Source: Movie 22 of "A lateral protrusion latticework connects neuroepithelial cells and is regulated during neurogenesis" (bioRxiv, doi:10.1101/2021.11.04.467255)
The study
The authors electroporate the neural tube of chick embryos so that only a scattered subset of cells is labelled, then film living spinal cord explants (about stage HH17-18) face-on from the apical surface. They study the shape, movement and contents of the apical ends (endfeet) of neuroepithelial cells and of the protrusions that extend sideways just below the apical surface.

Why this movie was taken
It follows an organelle and the cell outline together. Cells express pm-mKate2, a plasma membrane marker (shown in magenta), and mNeonGreen-TOMM20, a mitochondrial marker (shown in green); the colour assignment is inferred from the frames. No drug treatment is mentioned. Unlabelled cells fill the dark areas between labelled ones. Single panel; maximum intensity projections of deconvolved widefield images (usually 10 planes, 0.5 µm apart). One frame every 10 s; the printed clock, read as min:s, runs from 00:00 to 15:00. No scale bar is visible in the supplied frames.

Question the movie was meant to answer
Where are the mitochondria, and how do they move relative to the cell membrane and its protrusions over time?

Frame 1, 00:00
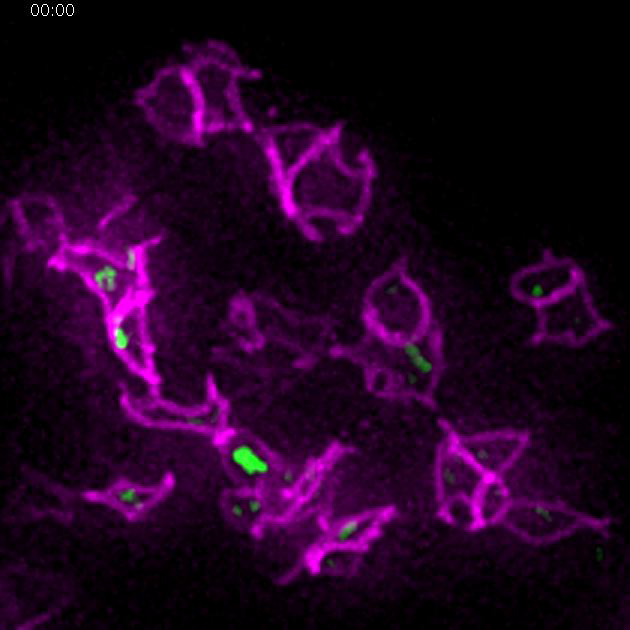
The chick spinal cord is still a neuroepithelium at this stage. Each progenitor is a long, thin cell spanning the wall of the neural tube, with an apical endfoot facing the lumen and tied to its neighbours by adherens junctions. The nucleus usually lies deeper, so this face-on view samples only the top few micrometres of each cell. Just below the junctions, cells can extend protrusions sideways between or across neighbours. Mitochondria, which supply ATP and buffer calcium, typically travel on microtubules. In endfeet of this tissue and stage, microtubules radiate from the centrosome, follow the junctional rim and continue down the cell [PMC5653239]. Companion movies show both actin and growing microtubule tips inside lateral protrusions, so tracks may exist there. The movie asks whether mitochondria enter those protrusions or stay in the endfoot.

At the start, pm-mKate2 outlines scattered endfeet ranging from rounded or polygonal to narrow and stretched, which suggests that apical areas differ widely. Borders between labelled neighbours look brightest, probably because two labelled membranes abut there. Several cells already bear spikes at their corners, candidate subapical protrusions reaching over unlabelled neighbours. TOMM20 marks a few compact clusters or short rods, mostly inside the endfeet, with none evident in the thinnest spikes. Some endfeet show little or no TOMM20, so their mitochondria may lie deeper, or they may express little reporter; the one very bright cluster could likewise reflect high expression or dense packing.

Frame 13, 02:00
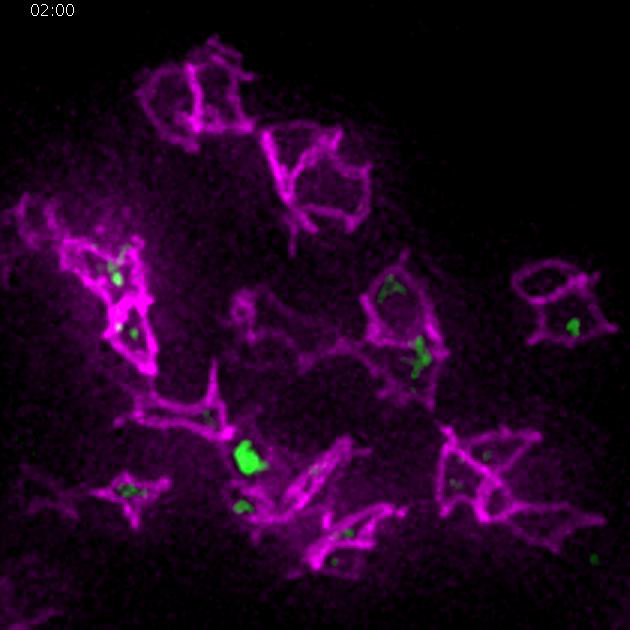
Over two minutes the endfeet hold their overall arrangement while their mitochondria and edge protrusions remodel, each within its own part of the cell. In the rounded central endfoot, TOMM20 goes from a faint speck to a small branched network, and its neighbour's rod becomes branched too. In the isolated pair, a spot flickers into one cell at 00:40 to 00:50 and is a lasting cluster from 01:20. The partner's cluster is still present then and drops out of view only by 01:50, so the first appearance is not mitochondria crossing between cells. They more likely rose from deeper in the cell into the few micrometres imaged, probably along the microtubules that run the length of these cells [PMC5653239]. In the tapered endfoot, one cluster resolves into two, one beside the membrane and one further inside; separation of overlapping mitochondria or fission could both explain this.

Meanwhile, a thin protrusion grows from a corner of an upper endfoot, the star-shaped cell adds a spike, and another cell's corner spike shrinks back. A membrane link between the tapered endfoot's tip and the flat endfoot beside it also thins. This speed fits actin turnover. None of these thin protrusions contains detectable TOMM20.

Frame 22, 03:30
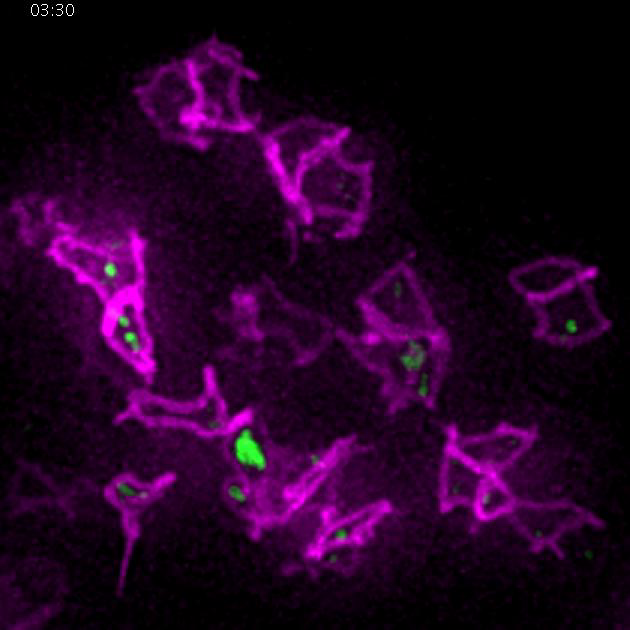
The star-shaped cell is now putting out a long subapical protrusion while keeping its mitochondria in the endfoot. An existing corner spike thickens by about 02:30, then lengthens fastest between 02:40 and 03:00 and persists. It ends as a broad base with a hair-thin tip, longer than the endfoot is wide, while the spike on the cell's opposite side is lost. The probable driver is actin polymerising behind the tip, although part of the thin process could have moved into the imaged depth. TOMM20 reaches neither base nor tip, so this outgrowth does not require mitochondria inside it; ATP may diffuse from the endfoot. The flat endfoot beside the very bright cluster also starts to push out a corner spike from about 03:10.

Mitochondria elsewhere keep shifting. In the isolated pair, the upper cell's TOMM20 returns at 02:10 after a brief absence and is gone again by 03:20, which supports vertical shuttling. In the lower cell of the central pair, an elongated element separates toward a narrow corner but stays inside. In the tapered endfoot, mitochondria repeatedly align as a rod and separate, which favours overlap over lasting fission.

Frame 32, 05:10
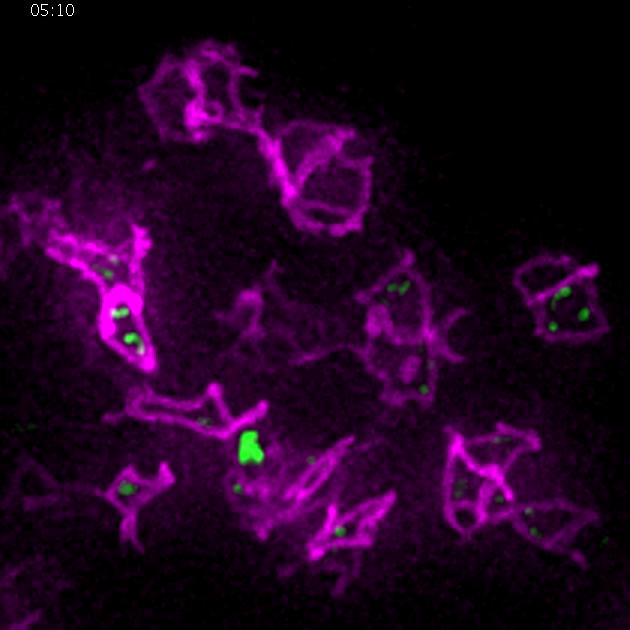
The star-shaped cell now withdraws its long subapical protrusion partway, so this outgrowth was a transient probe rather than a stable extension. It stays long until about 04:20, has forked by 04:40, and is about half its peak length by 05:10, with two short prongs. Actin disassembly with myosin-driven pulling would fit, though the tip could have left the imaged depth. The endfoot broadens as it shortens, probably because membrane and cytoplasm return to it, and TOMM20 stays there throughout. An upper endfoot also loses its thin protrusion, while the central pair gains curved spikes on the side away from the star-shaped cell. The flat endfoot trades one spike for another: the one beside the very bright cluster lengthens steadily while its neighbouring corner's spike shrinks. None of these carries detectable TOMM20.

In the isolated pair, the lower cell's single cluster gives way to elongated elements and then three separate clusters around the endfoot. In the central pair's lower cell, the mitochondrial network shrinks to a speck as pm-mKate2 accumulates inside the outline from about 04:20. That patch may be endocytosed membrane or a surface fold; whether it displaces the mitochondria is unclear.

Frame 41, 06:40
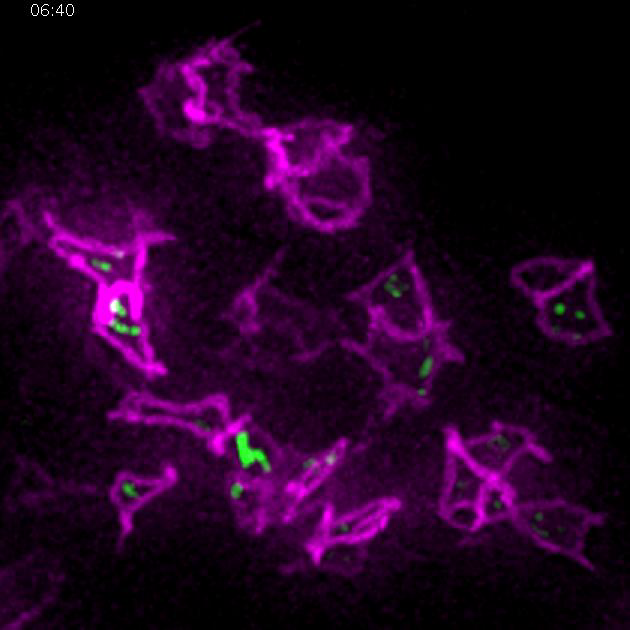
Mitochondria now redistribute within endfeet, while protrusions keep turning over without detectable TOMM20. In the tapered endfoot, they separate and realign until about 06:00, then gather by 06:40 at the broad end, leaving the narrow end free of signal. Short microtubule-based moves would fit, but so would cytoplasmic flow. The very bright cluster stays compact until 06:20, then opens into a bent rod by 06:40. Reorientation or loosening of packed mitochondria explains this more simply than growth.

In the central pair's lower cell, the internal pm-mKate2 patch is gone by 05:40, and TOMM20 expands from a speck into an elongated element along the lateral edge. This reversal fits temporary displacement, though independent movements in depth remain possible.

The star-shaped cell's retraction slows, leaving a short remnant with a hair-thin tip on a near-triangular endfoot, and the central pair's curved spikes shorten. The flat endfoot holds its long corner spike until about 05:50, then pulls most of it back by 06:20. Meanwhile, the uppermost endfoot extends a hair-thin process from about 06:10, and the endfoot above the tapered cell starts a sideways process from about 06:20, probably by actin assembly.

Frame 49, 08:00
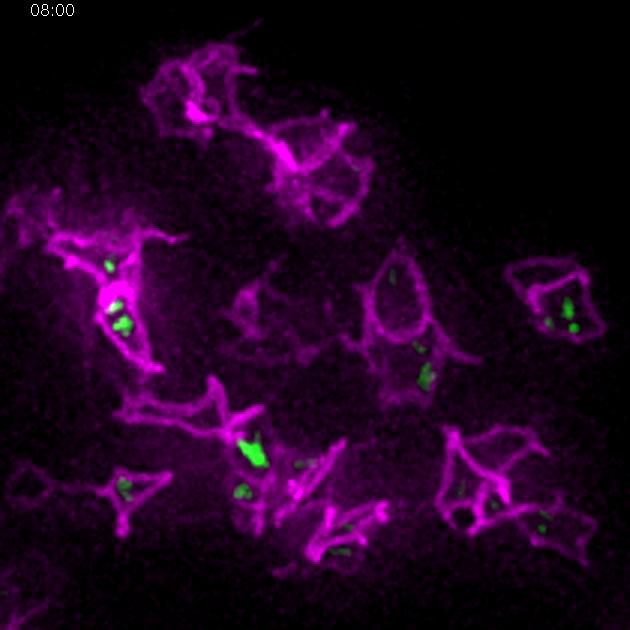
The endfeet continue to send out and withdraw thin protrusions while their mitochondria rearrange behind them. The flat endfoot beside the very bright cluster shows this best: the corner spike it had pulled back lengthens again by 07:30, then its second corner, flat since about 06:40, peaks upward by 07:50 to 08:00. Its own faint TOMM20 near these corners drops out of view at 08:00, so this growth proceeds without visible mitochondria beside it. The central pair extends a long lateral process from about 06:50, and the endfoot above the tapered cell keeps and lengthens its sideways process, which hooks by 07:40 and straightens by 08:00. None contains detectable TOMM20, consistent with actin-driven growth supplied from the cell body.

The very bright cluster recondenses by 07:10, elongates, then shortens again, which supports reorientation or packing changes over mitochondrial growth. In the central pair, the upper endfoot loses most of its network by 07:20 while the lower cell's lateral element thickens. Because the lower cell held its own mitochondria beforehand, transfer is not needed to explain this; each set probably moved in depth. In the isolated pair's lower cell, separate clusters meet, then spread into an elongated group plus neighbouring spots.

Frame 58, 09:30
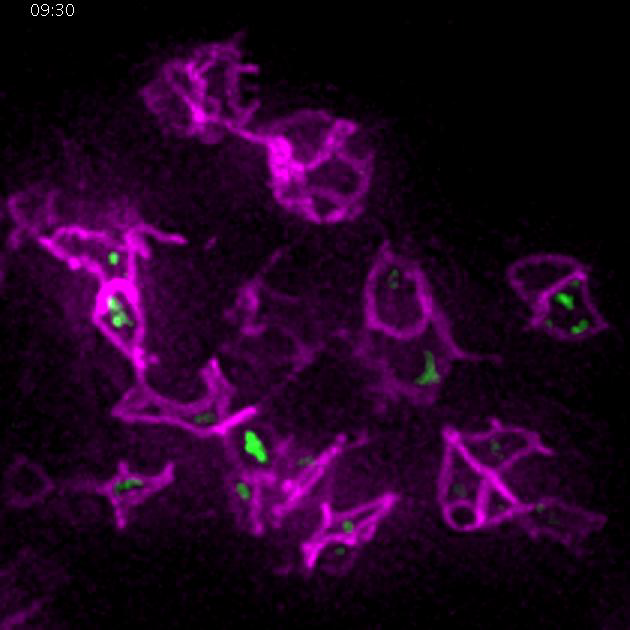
The flat endfoot's mitochondria return to view: its faint TOMM20, present from the start and lost at about 08:00, reappears near its protruding corners by 08:30 and then covers a larger area than before through 09:30. Rise from deeper in the cell into the imaged layer would explain both the brief loss and the return. The signal sits near the base of the corner protrusions but does not enter them, although the upper corner stays extended, so mitochondria can approach these sites without following the membrane outward.

The tapered endfoot's narrow tip swings toward the flat endfoot and rejoins its upper edge from about 08:10. The two were linked at the start, but that link had thinned away by 04:00 and showed only faintly from 06:50, so this contact can be lost and remade; overlap at different depths could still mimic it. From 08:40 the tapered endfoot narrows near this tip and forms small side buds, while its mitochondria keep rearranging at the broad end.

The star-shaped cell regrows short spikes from about 08:40 as its TOMM20 lengthens along the endfoot, so its edge remains able to protrude. The central pair's lateral process also reaches further, still without detectable TOMM20.

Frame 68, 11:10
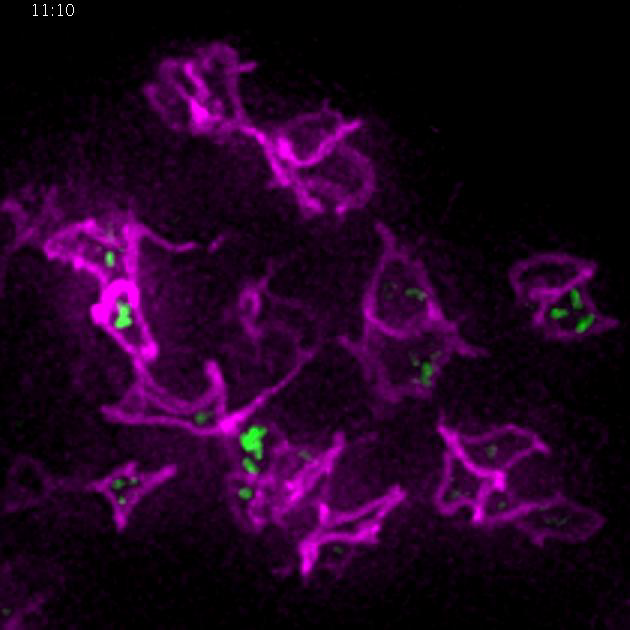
The flat endfoot is now joined across the gap to the faintly labelled cell by a long thin process from its corner nearest the very bright cluster, while its mitochondria stay behind. The spike remains short and thick until about 10:40, tapers at 10:50, and is continuous with the far side by 11:00. That last step is about three times the star-shaped cell's fastest, so growth from one end alone seems unlikely. A faint strand lay along the path at 09:30, and between 09:40 and 10:10 a strand from the far side pointed toward the spike. Two protrusions may therefore have met tip to tip, as a companion movie shows for non-neighbouring cells, or an existing process came into the imaged depth. TOMM20 condenses near the base without entering.

Elsewhere mitochondria disperse: the very bright cluster loosens and separates into pieces, and the isolated pair's lower cell now holds three short rods. The star-shaped cell's rod resolves into spots, one moving by 10:50 into the tapering corner that bears its lower spike. Separation of overlapping organelles or fission could explain these breakups. The central pair's upper endfoot tapers from an oval, probably through altered cortical tension, and a small round membrane compartment in the multicell group disappears by 10:40, through collapse or movement in depth.

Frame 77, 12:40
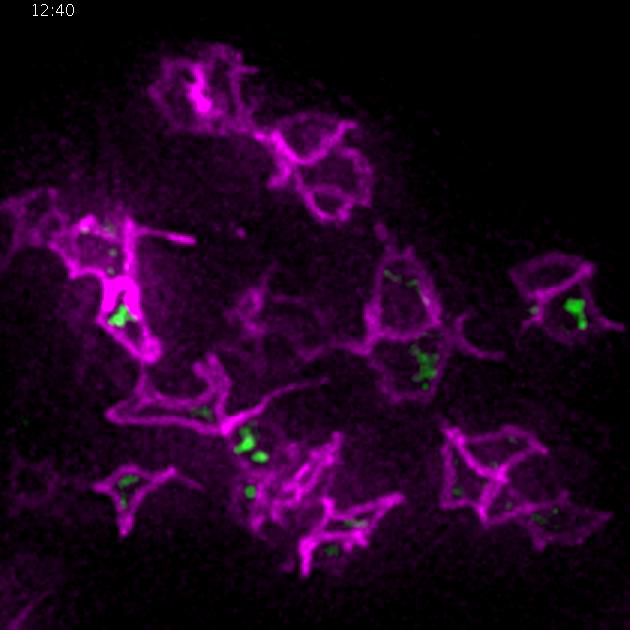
The flat endfoot's long process changes course within about 20 s, as expected of a probing protrusion. It thins but still reaches out at 11:50. At 12:00 only a stub and scattered fragments remain; by 12:10 a detached strand lies along a new course, and by 12:20 it is continuous with the same corner, then lengthens by 12:40, angled away from the faintly labelled cell. Contact, if made, was therefore not held. Because the strand shows before it joins the corner, the process may have swung or passed through depth rather than fully retracted and regrown. The flat endfoot's TOMM20 remains inside throughout.

The star-shaped cell brings mitochondria closest to a protrusion: by 12:30 TOMM20 stretches into the tapering neck that leads to its lower spike, but stops short of the tip. A hair-thin process from another corner has no detectable TOMM20.

In the isolated pair's lower cell, the three rods gather by 11:40 and are mostly one compact cluster by 12:40. This quick reversal favours clustering and separation over lasting fission. The very bright cluster instead splits further into pieces. The central pair's upper endfoot stays narrowed toward its apex, while the lower cell's mitochondria spread into a branched network.

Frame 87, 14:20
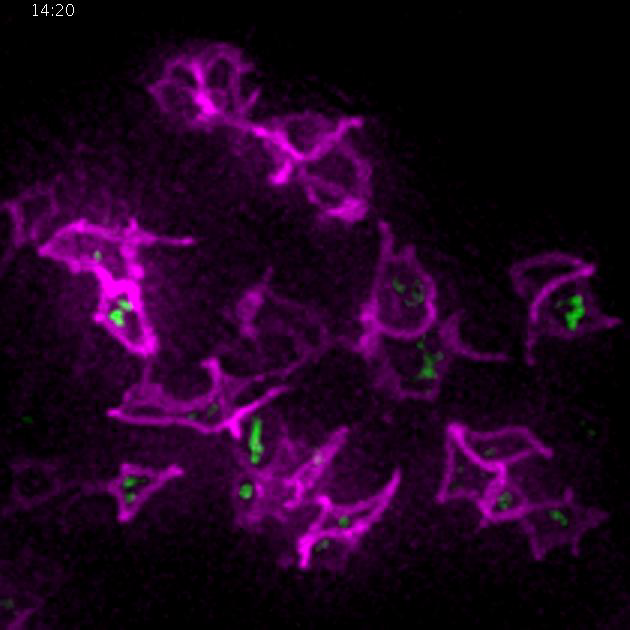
The very bright mitochondria now reorganise, passing from separate pieces to a ring by 13:50, two near-parallel rods at 14:00 and one long rod by 14:20. Several mitochondria probably slid and turned, perhaps around another organelle or along the cell cortex. TOMM20 in this group roughly halves between 14:00 and 14:10, so the second rod more likely left the imaged depth than joined the first, and earlier splitting need not have been fission.

The flat endfoot holds its long process until about 13:50, then draws it back to a shorter, thicker spike by 14:20 as a short spur forms at its base. Meanwhile a thinner strand assembles from its neighbouring corner, in fragments from 13:20 and attached by 14:00. Local actin turnover probably drives both. TOMM20 lies near that corner but still does not enter.

The star-shaped cell briefly spreads the end of its lower protrusion into a broad, lamella-like foot from 13:00 to 13:40, then contracts to a compact triangle, losing most of its hair-thin process. Its TOMM20 stays in the neck and endfoot and does not follow the membrane into the foot. In the isolated pair, the shared border bows and extends a spike beside the lower cell. In the multicell group, TOMM20 becomes clearer in a small endfoot from about 13:30, probably rising from below.

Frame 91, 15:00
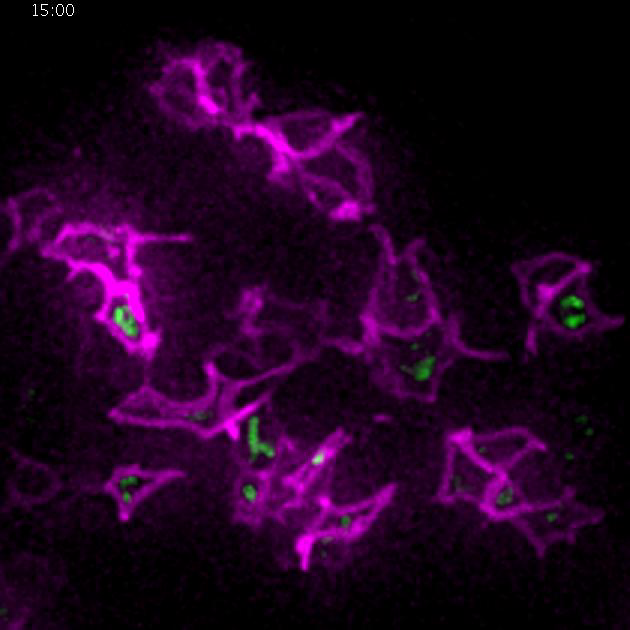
The very bright mitochondria split and rejoin within 40 s: the rod divides into a curved piece and a spot at 14:40, realigns by 14:50 and forms an L by 15:00. Such quick reversal again favours sliding and turning of several mitochondria over lasting fission, and their signal dips and recovers as if some also move in depth. Those in the tapered endfoot spread from two spots into a ring-like group, perhaps around another organelle. The isolated pair's cluster opens into separate elements, while in the endfoot above the tapered cell the existing TOMM20 brightens at 14:40 and fades by 15:00, fitting movement in depth.

The flat endfoot shortens its corner spike as the beaded strand from its neighbouring corner becomes continuous toward the faintly labelled cell. Membrane may have filled or thickened that strand, or the two cells' processes may have met.

In the cluster of endfeet beside the very bright mitochondria, TOMM20 brightens in a narrow profile, as it did briefly near 01:00 and 07:00. The profile has kept two parallel borders throughout, so it is more likely a squeezed endfoot than a protrusion. The thin processes still lack detectable TOMM20, though dim mitochondria could be missed.

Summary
Neuroepithelial progenitors keep their apical endfeet in place while remodelling the membrane around them and the mitochondria within them. Over 15 min the labelled endfeet largely keep their neighbours, although individual shapes narrow or bend. Most thin subapical protrusions grow and withdraw within minutes. The star-shaped cell extends one from about 02:30, has pulled back half of it by 05:10 and keeps a short remnant. The flat endfoot cycles one corner spike, out by 05:10 and back by 06:20; a long process spans the gap by 11:00, switches course at 12:00 to 12:20 and shortens by 14:20. Some last longer: the endfoot above the tapered cell holds a sideways process from about 06:20 to the end. Actin turnover probably drives this, but actin was not labelled here.

TOMM20-labelled mitochondria gather, separate and realign over tens of seconds, as in the isolated pair's lower cell (three clusters at 05:10, one by 12:40). They also appear and disappear, probably by moving along the cell's long axis through the thin imaged layer: the flat endfoot's vanish from 08:00 to 08:20, and the very bright group loses more than half its signal by the end while the field's total falls only slightly. Microtubules run the length of these cells [PMC5653239], so transport along them is likely but untested.

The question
Mitochondria lie mainly in the body of the endfoot and move within it, largely independently of the membrane's protrusions. The star-shaped cell's outgrowth (03:30) and the flat endfoot's processes (11:10 and 12:40) extend without detectable TOMM20. Neither growth nor retraction therefore needs visible mitochondria inside. Mitochondria can come close: TOMM20 sits at the base of the flat endfoot's processes and, from about 10:50, in the tapering neck of the star-shaped cell's lower spike, but does not follow when that spike spreads into a broad foot (13:00 to 13:40). Lack of tracks may not explain this, because a companion movie shows growing microtubule tips inside lateral protrusions.

The movie answers the question partly. Location is clear for bright cells, but dim mitochondria could be missed, some endfeet show little TOMM20, and the projection hides depth. One narrow TOMM20-positive profile is probably a squeezed endfoot but could be a broad protrusion, so exclusion from every protrusion is not established.

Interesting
1. The flat endfoot reuses one corner for successive protrusions (05:10, 08:00, 11:10, 12:40). A lasting actin-nucleating site, perhaps at a junction vertex, could explain this. A strand from the opposite cell approaches the spike before the 11:00 bridge, so part of it may be two protrusions meeting. Confidence is high for reuse and low for mechanism; test with two membrane colours, F-actin and junction markers, plus Arp2/3 or formin inhibition.

2. Mitochondria form ring-like groups in the very bright set (13:50) and the tapered endfoot (15:00). They may surround another organelle, such as the centrosome, or follow the ring of microtubules under the junctions of these endfeet [PMC5653239]. Confidence is low, since chance overlap could mimic rings; test with centrosome and microtubule markers and fast volumetric imaging.

3. In the central pair's lower cell, an internal pm-mKate2 patch appears as mitochondria dwindle (04:20 to 05:10), and they expand again after it has gone (05:40 to 06:40). A large endosome or membrane fold may displace them. This happened once, so confidence is low; test with endosome markers, extracellular dye uptake and endocytosis inhibition.

